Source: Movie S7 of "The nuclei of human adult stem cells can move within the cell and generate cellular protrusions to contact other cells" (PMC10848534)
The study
The authors culture mesenchymal stem cells from the bone marrow of healthy human donors, place them in neural induction medium (with retinoic acid and dibutyryl cAMP), and use live imaging and confocal microscopy to study the shape and position of the nucleus during neural-like differentiation.

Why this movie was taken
It is one of several examples following individual cells and their nuclei after induction. Cells were transfected with histone H2B-eGFP, which labels chromatin, so the nucleus of a transfected cell is green; nuclei of non-transfected cells are not labelled. Grey is phase contrast, overlaid with the green in a single panel. Arrows were added by the authors. Widefield microscope, 40X objective, gridded culture dish, one image every 10 min, within the first 70 h after induction medium was added. No clock or scale bar is visible in the frames supplied; some frames are repeated in the file.

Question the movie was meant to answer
What happens, if anything, to the shape and position of the nucleus and to the shape of the cell over time in neural induction medium?

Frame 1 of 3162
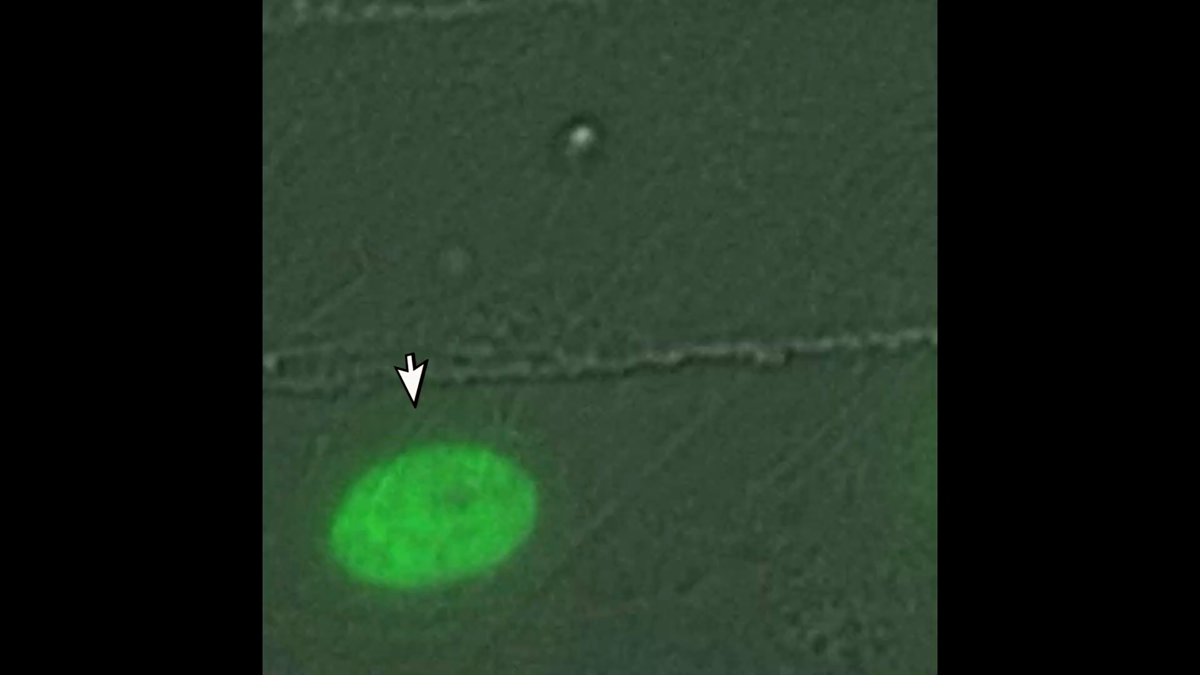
The marked cell is a human bone marrow stromal cell that still looks interphase and well spread, at or near the start of its recorded response to neural induction. Its H2B-eGFP fills a large, smooth oval nucleus, with no condensed chromosomes. A small patch that excludes the histone is probably a nucleolus, where ribosomal RNA is made and chromatin is sparse. The cytoplasm is so thin that phase contrast barely resolves it. Faint oblique streaks beside the nucleus are probably actin stress fibres, although actin is not labelled here. The long ridges crossing the field are probably the dish grid, though a cell margin is possible.

In spread mesenchymal cells generally, stress fibres pull on focal adhesions and press the nucleus flat, while LINC complexes couple the lamina to actin and microtubules. Nuclear shape and position therefore report the balance of cytoskeletal forces. Retinoic acid acts through nuclear receptors on transcription, and dibutyryl cAMP activates PKA, which commonly lowers RhoA-driven contractility. Induction could thus release the cell's spread shape and free the nucleus to deform or move. The movie tests whether that happens, and whether any change in cell shape accompanies it. This single frame shows only the starting form.

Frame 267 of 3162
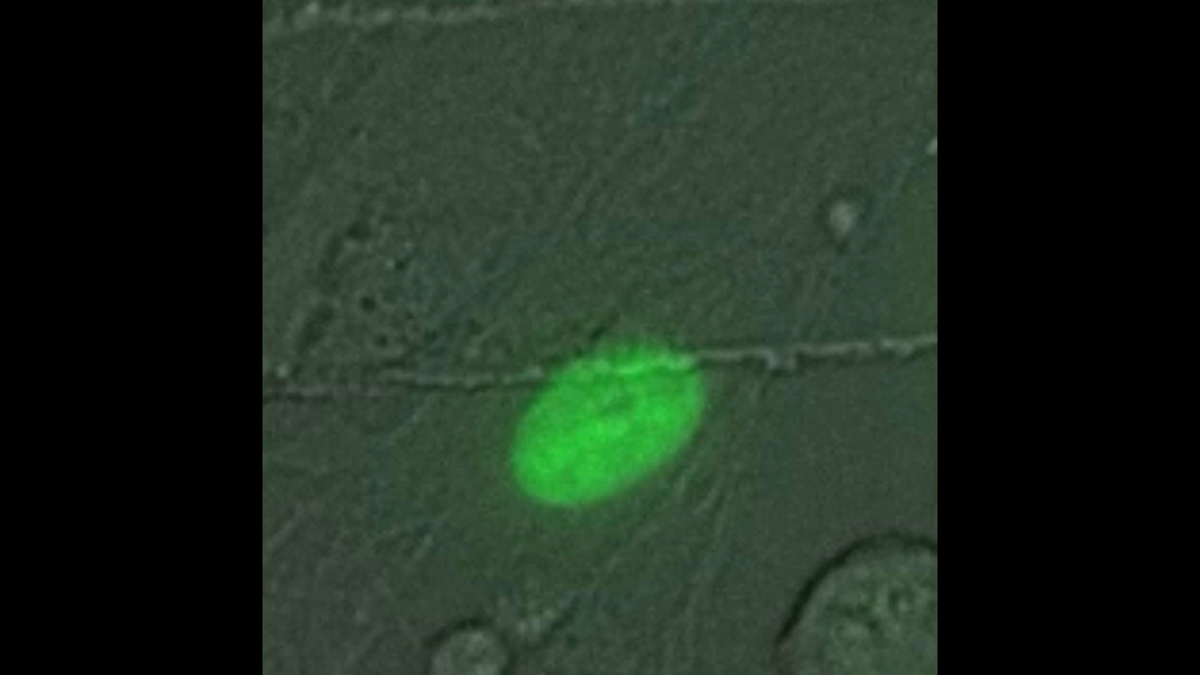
The nucleus has started to travel after a long stationary phase, which suggests that the forces holding it in place have become unbalanced. It stays near its starting position for most of the interval, then shifts about one nuclear length, mostly in the last part, and overlaps the long ridge. That ridge stays fixed, so the movement is not stage drift and the ridge is very probably the dish grid rather than a cell margin.

The nucleus keeps its smooth oval outline and probable nucleolus, with chromatin still in interphase. Its long axis tilts toward the faint oblique fibres, perhaps because linked actin or microtubules are pulling and turning it. It deforms little, at most narrowing slightly, so moving does not yet require reshaping. The cell's margins are unresolved: the nucleus could be moving through the cytoplasm or being carried by a migrating cell.

Two unlabelled rounded bodies appear nearby, probably neighbouring cells retracting and thickening or moving in.

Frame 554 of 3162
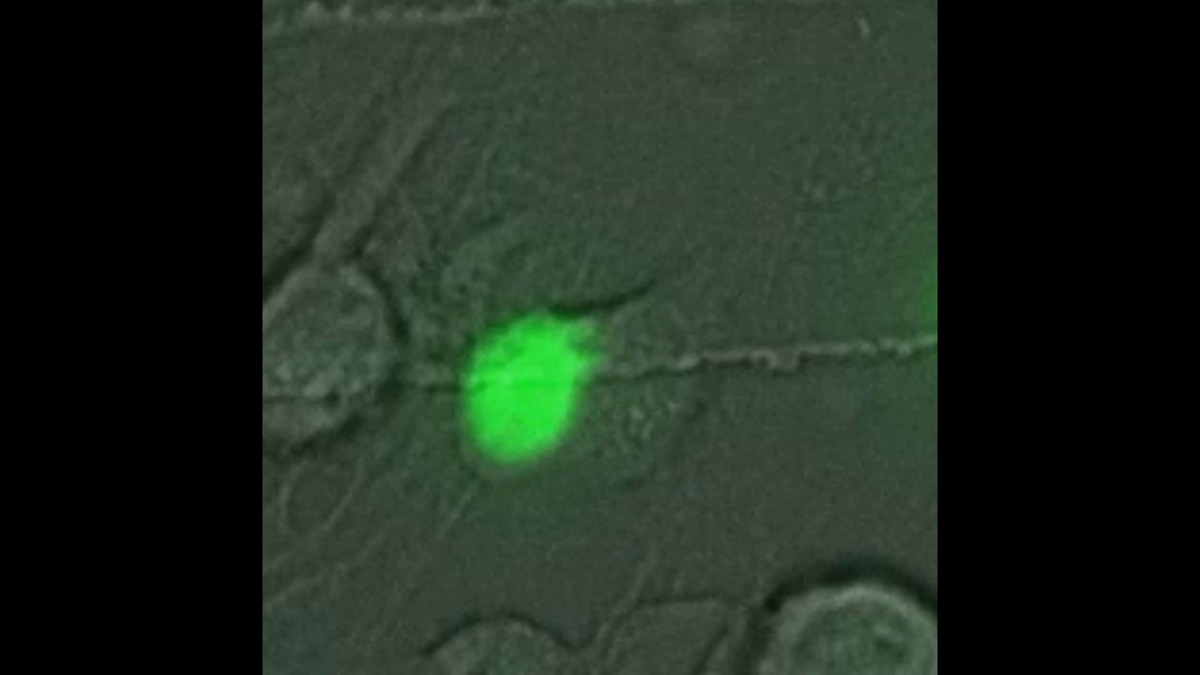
The marked cell appears to lose the tension that kept its nucleus flat. The nucleus first crosses the grid line and rotates, still a smooth oval. It then turns back toward the neighbour beside it and within about two hours becomes compact, its projected area falling to a little over half as H2B-eGFP brightens. The collapse is uneven. One flank draws in first, cutting a deep notch and leaving a bright, thick part beside a dim part that is still thin; the thin part then shrinks to a ragged side lobe. As actomyosin tension falls, a nucleus probably becomes taller, stacking more chromatin along the widefield light path. Folding of one part over another, or some chromatin compaction, is also possible, but no mitotic chromosomes or apoptotic fragments are visible.

The lobe lies next to a new dark crease, so pressure or traction is probably local there; the crease may be a thickened cortex or a retracting cell edge. Granular cytoplasm and a faint curved margin now appear mostly on one side of the nucleus, suggesting that the cell is thickening with its nucleus off-centre.

The unlabelled neighbour first shows a flat nucleus with nucleoli, then rounds into a body bearing a long process. This suggests a shared response to induction, with processes probably left where adhesions hold during retraction.

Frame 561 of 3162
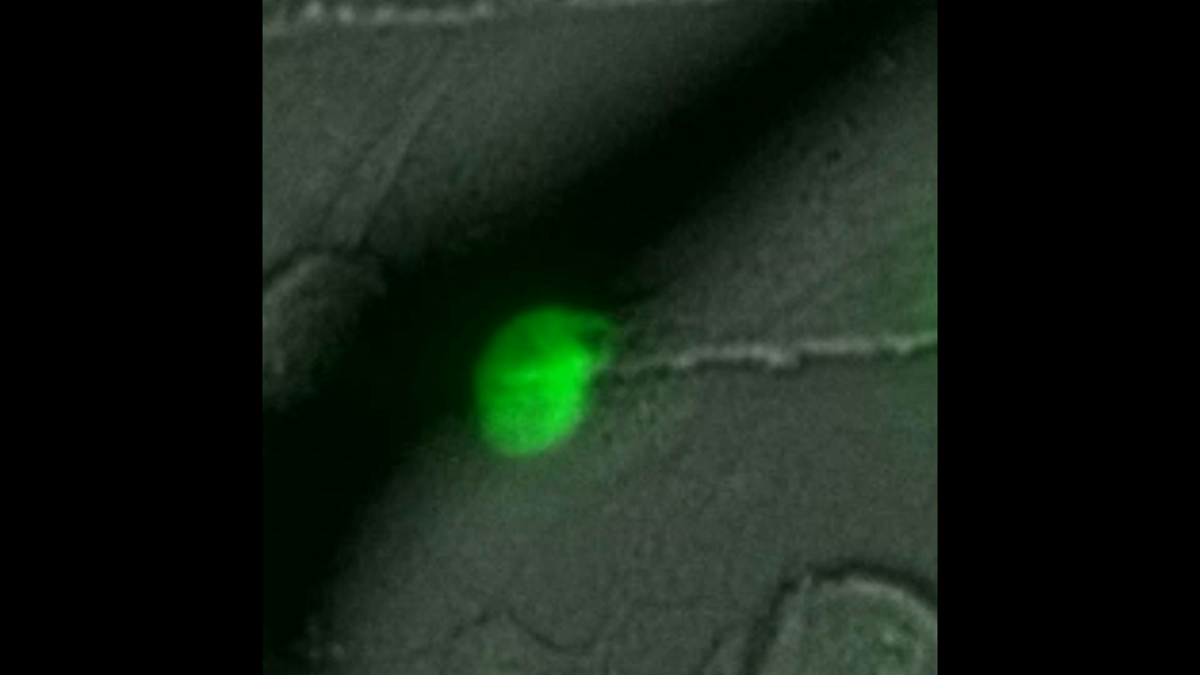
The nucleus holds its compact form and keeps the side lobe on its ragged edge, so the uneven collapse has left a lasting local deformation rather than a fresh one. H2B-eGFP outlines the lobe as a thin-rimmed, looped projection around a gap that contains little chromatin, while the rest of the nucleus stays a smooth oval of similar size and moves only slightly. This suggests local traction or squeezing through the cytoskeleton, perhaps where the lamina is weaker, though a fold seen edge-on, left from the flat nucleus, is also possible. Mitosis or apoptosis remains unlikely, with no separate chromosomes or fragments.

The broad dark band is probably an out-of-focus object blocking the transmitted light, not a cell process. It hides the neighbour's margin and the crease, and the apparent dimming of one nuclear half beneath it is not evidence of chromatin change. The bright bar across the nucleus follows the grid line, so it is probably optical. Granular cytoplasm still lies beside the lobed edge, consistent with an off-centre nucleus.

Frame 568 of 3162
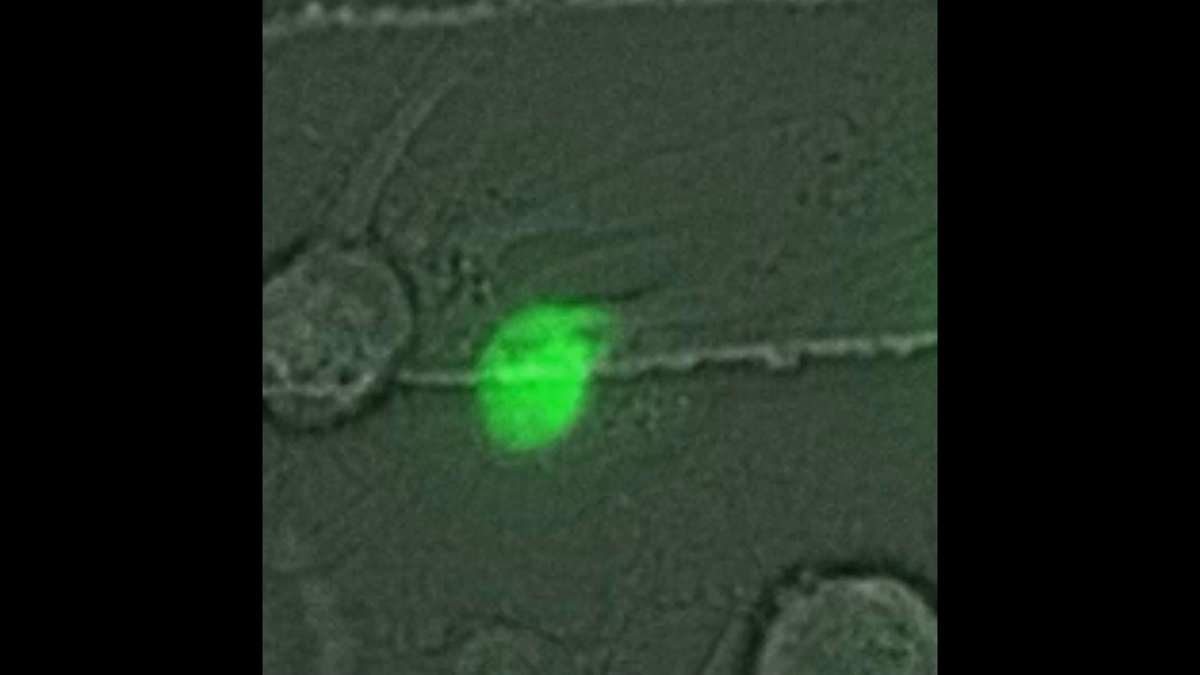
The nucleus keeps its compact, lobed form with almost no movement, so the deformation is being sustained for now. With the dark band gone, H2B-eGFP is bright in both halves, confirming that the dim half was shaded rather than losing or rearranging chromatin. The side lobe and the chromatin-poor notch at its base persist, which argues against an artefact of the shadow, though a nuclear fold remains possible.

Fine streaks and the dark crease now show clearly beside the lobe, running away from the nucleus. They are probably cytoskeletal bundles or membrane folds that could still pull on or indent that edge, so tension may have been lost only in part and the cell may still be thinly spread. Granules also appear between the nucleus and the rounded neighbour, which weakens the earlier case for an off-centre nucleus, unless they belong to the neighbour. That neighbour remains rounded with its long process, so it too has held its form.

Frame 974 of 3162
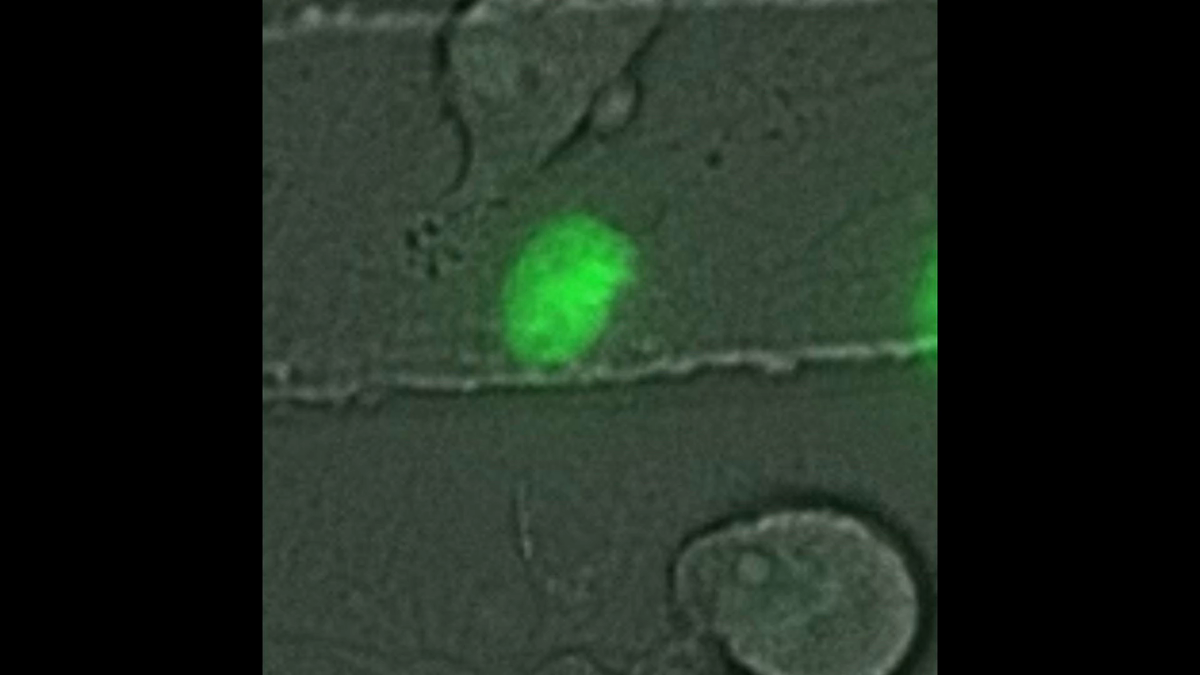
The nucleus regains a smoother outline and then moves again, so its lobe was a reversible deformation. The streaks beside the lobe fade first, and the chromatin-poor gap closes, leaving a blunt shoulder; this fits release of local traction, though an unfolding nuclear fold would look similar. The nucleus then shifts about half its length, mostly late in the interval, clearing the fixed grid line while staying compact. Compaction and lobing are therefore separable, and interphase chromatin persists.

The rounded neighbour elongates, forms bleb-like bulges, crawls past the marked nucleus and finally flattens enough to reveal its own nucleus. Its rounding was thus reversible and compatible with motility. Its contact may have pushed or dragged the marked cell, but the nucleus keeps moving as they separate, so internal motors or whole-cell migration remain possible. Late on, a second rounded cell pushes out a blunt tip containing a nucleolus-like spot, so its nucleus probably sits at that edge and shapes the protrusion.

The granules remain after the neighbour leaves, so they probably belong to the marked cell, and the nucleus need not lie at its edge. Its margins remain unresolved.

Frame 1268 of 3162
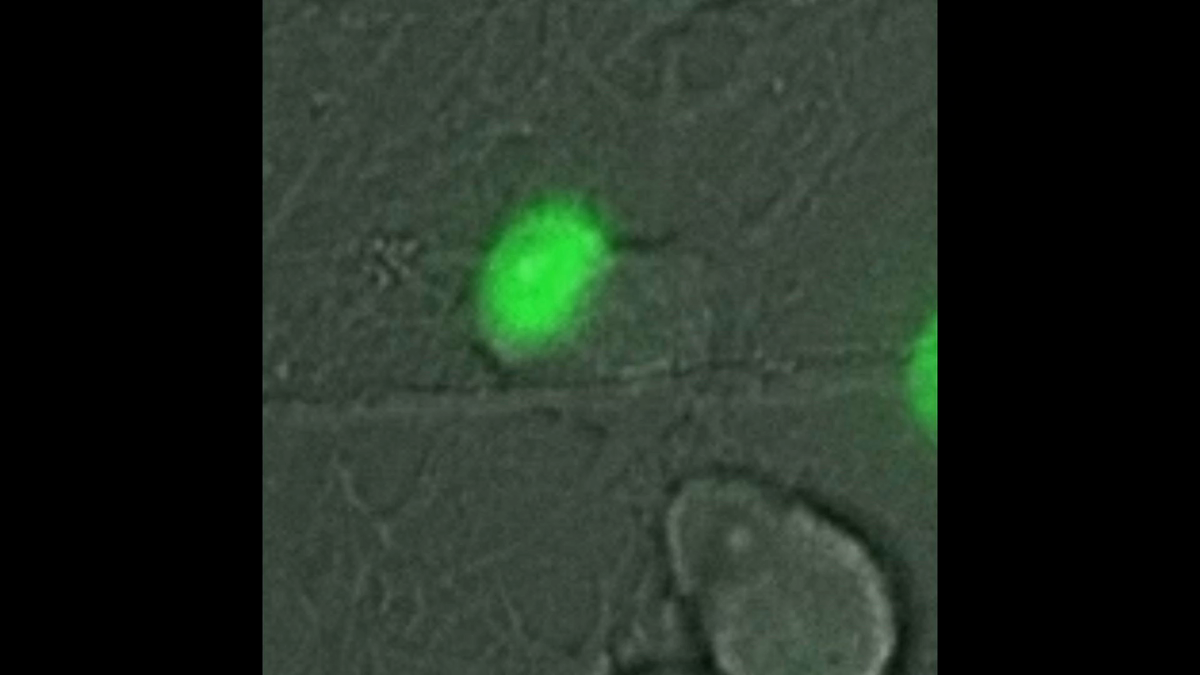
The nucleus rocks back and forth with little net travel, as expected if opposing cytoskeletal forces alternately win. It first swings between upright and tilted, then slides across the fixed grid line and quickly returns, staying in interphase throughout. One flank flattens, and the nucleus becomes slightly kidney-shaped as it crosses, then recovers most of its oval outline. Its shape is therefore repeatedly and reversibly remodelled, so the earlier smoothing was not a final release of tension.

The flattened flank faces a granular patch of cytoplasm. This could be the centrosome and Golgi region, where microtubules and dynein often push or pull on the nucleus, but neither is labelled. A thin dark crease meets the upper corner, and matching dark arcs appear beyond the opposite end of the nucleus, across the grid line. They may be parts of a cell edge that is thickening as it retracts, though a local tether or membrane folds are possible. The final, smaller and brighter form is uncertain, because focus has shifted.

The neighbour that had flattened slips away, yet the rocking continues, so its contact is not needed. The other rounded neighbour elongates without spreading, its probable nucleus and nucleolus staying at the narrower tip, and a second labelled nucleus also shifts, so nuclear mobility is not unique to the marked cell.

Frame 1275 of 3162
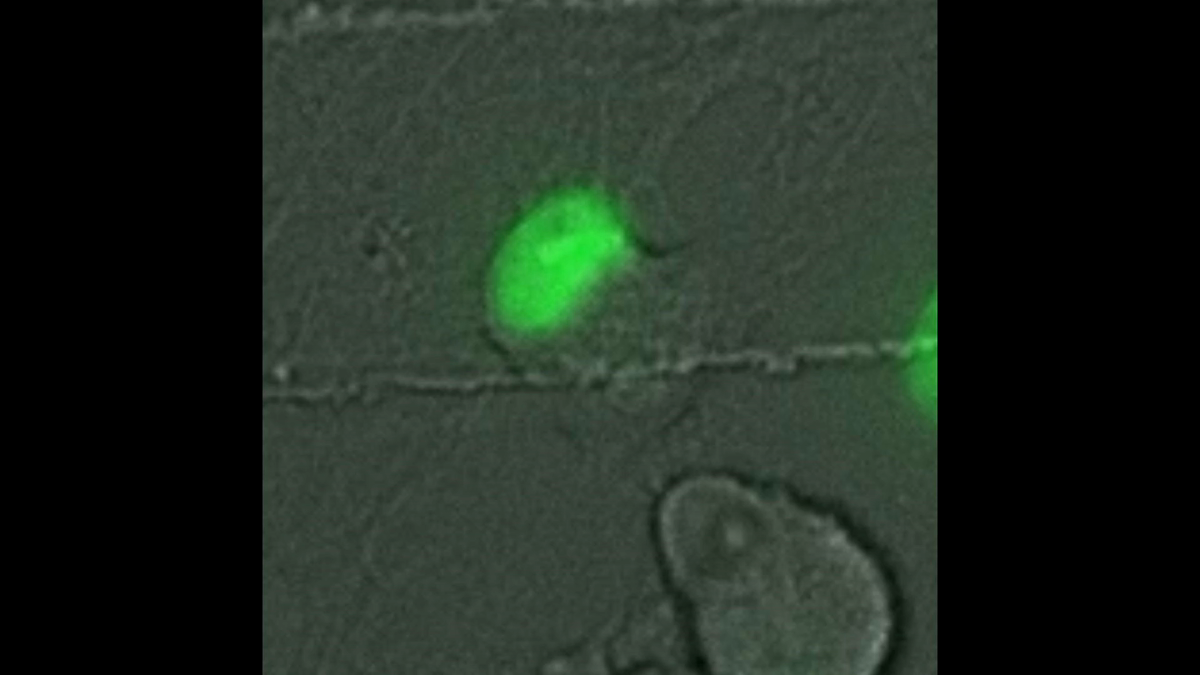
The nucleus is still being deformed on the flank facing the granular cytoplasm, so the recovery of its oval outline reported last time was incomplete or partly defocus. With the focus restored, that flank is nearly straight and ends in a blunt corner where the dark crease meets it, while the opposite side stays rounded. H2B-eGFP now shows a bright band running inward from that corner, probably a nuclear fold or overlapping lobe that stacks chromatin along the light path. Local pulling at the crease, or pressure from a crowded organelle region, could produce this. A probable nucleolus is visible again, and chromatin remains in interphase.

The nucleus barely travels. A dark contour hugs its lower end and seems to continue around the granules, which again favours an off-centre nucleus within a thicker cell body, though this could be a fold.

The rounded neighbour keeps its shape, with its nucleus and nucleolus still near its tip, so an off-centre nucleus is a stable feature of that cell.

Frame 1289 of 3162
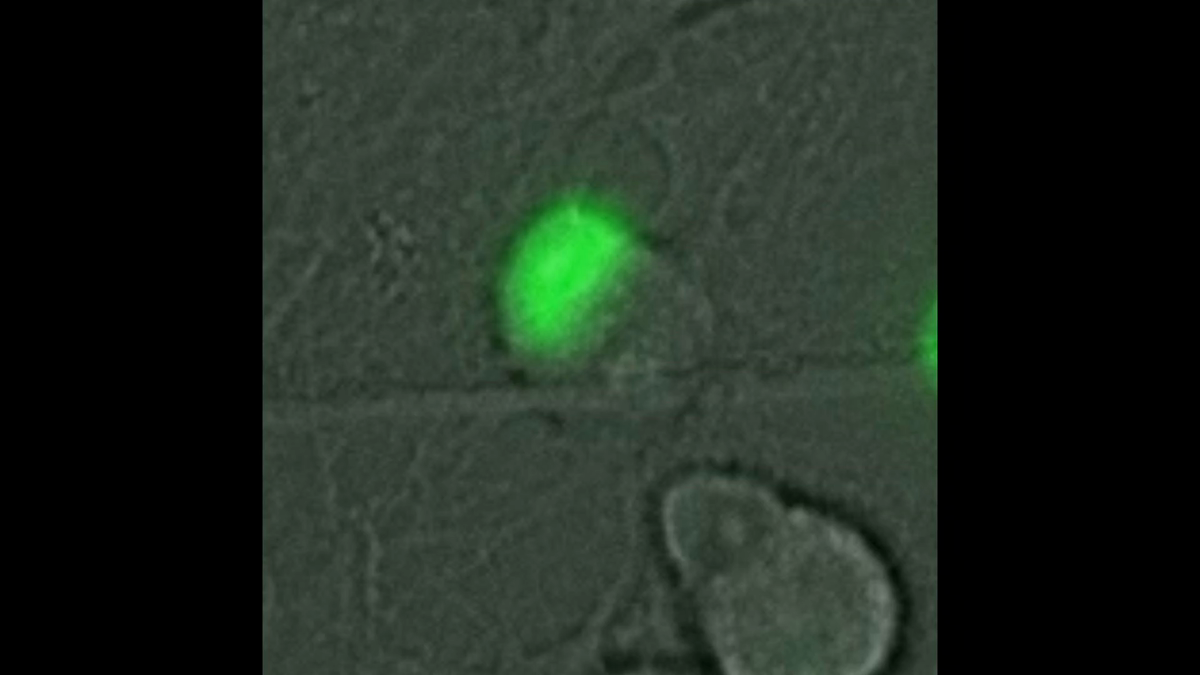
The nucleus stays in place and its flank facing the granular cytoplasm remains flattened, so the local load on that side is held rather than visibly increasing. The flank carries only a shallow dent while the image is sharp, and the blunt corner stays joined to the dark crease. A local tether at the corner, or a crowded organelle region pressing on the flank, would explain this, though neither is labelled. The final smooth oval is not good evidence of recovery, because the focus has shifted and the grid line has blurred. The inward chromatin band is also less distinct, so a fold remains unproven.

The new focal plane shows a faint curved margin running from the crease around the granules, so they seem to fill a rounded bulge against the nucleus. This strengthens the case for an off-centre nucleus in a locally thickened cell body.

The neighbour keeps its nucleus near its tip, with a shallow notch between that end and the main body, as it has shown on and off before; this may be a local cortical constriction behind the nucleus.

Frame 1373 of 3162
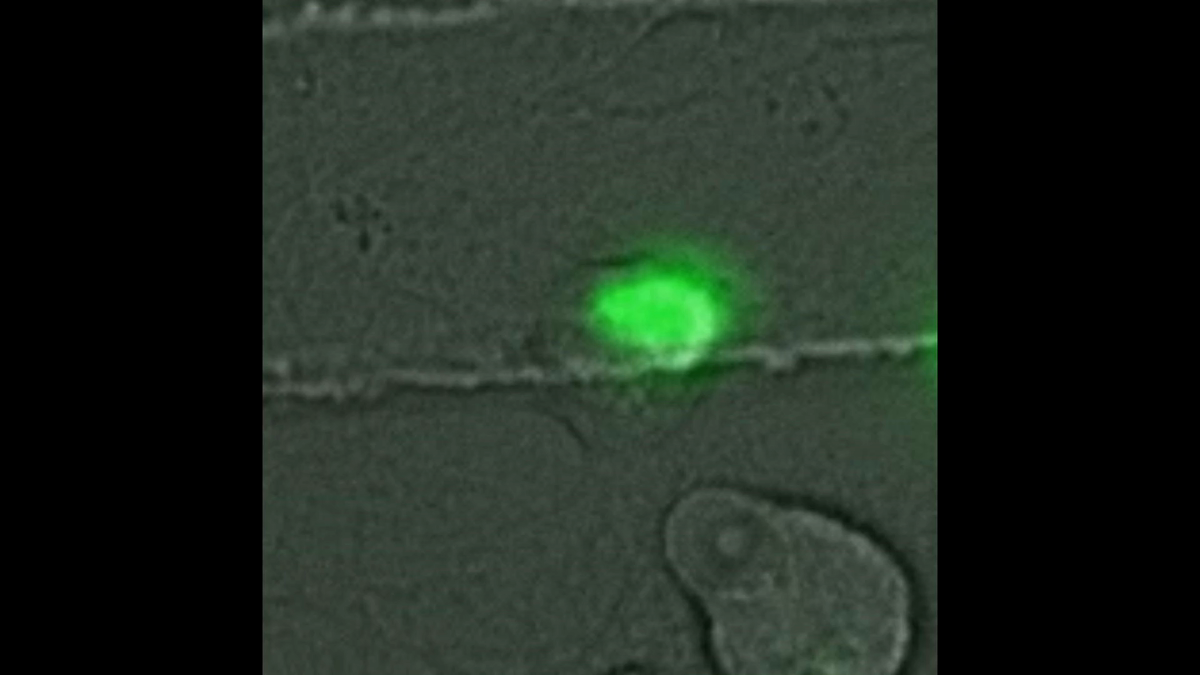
The cell edge draws in around the granules, and the nucleus then abruptly leaves its long-held position. A curved margin appears beyond the grid line and sweeps round the granular cytoplasm; the dark crease lies on the opposite side and is probably part of the same edge, so the cell is rounding up. Before moving, the nucleus tilts, then turns upright, and its corner beside the crease becomes sharply angled. Its flank facing the granules hollows as the lower end crosses the grid line, confirming a real kidney shape. In about the last 20 min it shortens to a near-disc, then travels roughly two-thirds of a nuclear length into the place held by the granules and reorients. The indentation is lost from view, and some granules now lie behind it.

Loss of the last adhesions holding the cell flat could free the nucleus to move. Microtubule motors pulling toward the centrosome, or rotation of the nucleus and organelles together, could then carry it; none of these is labelled. The crease stays almost where it was while the nucleus passes, so any tether there has let go.

H2B-eGFP now covers a smaller area with a blurred halo, though the grid line is sharp, so the nucleus probably stands taller or higher above the dish. Chromatin shows no mitotic or apoptotic figures. The neighbour holds its shape and its nucleus stays at its tip.

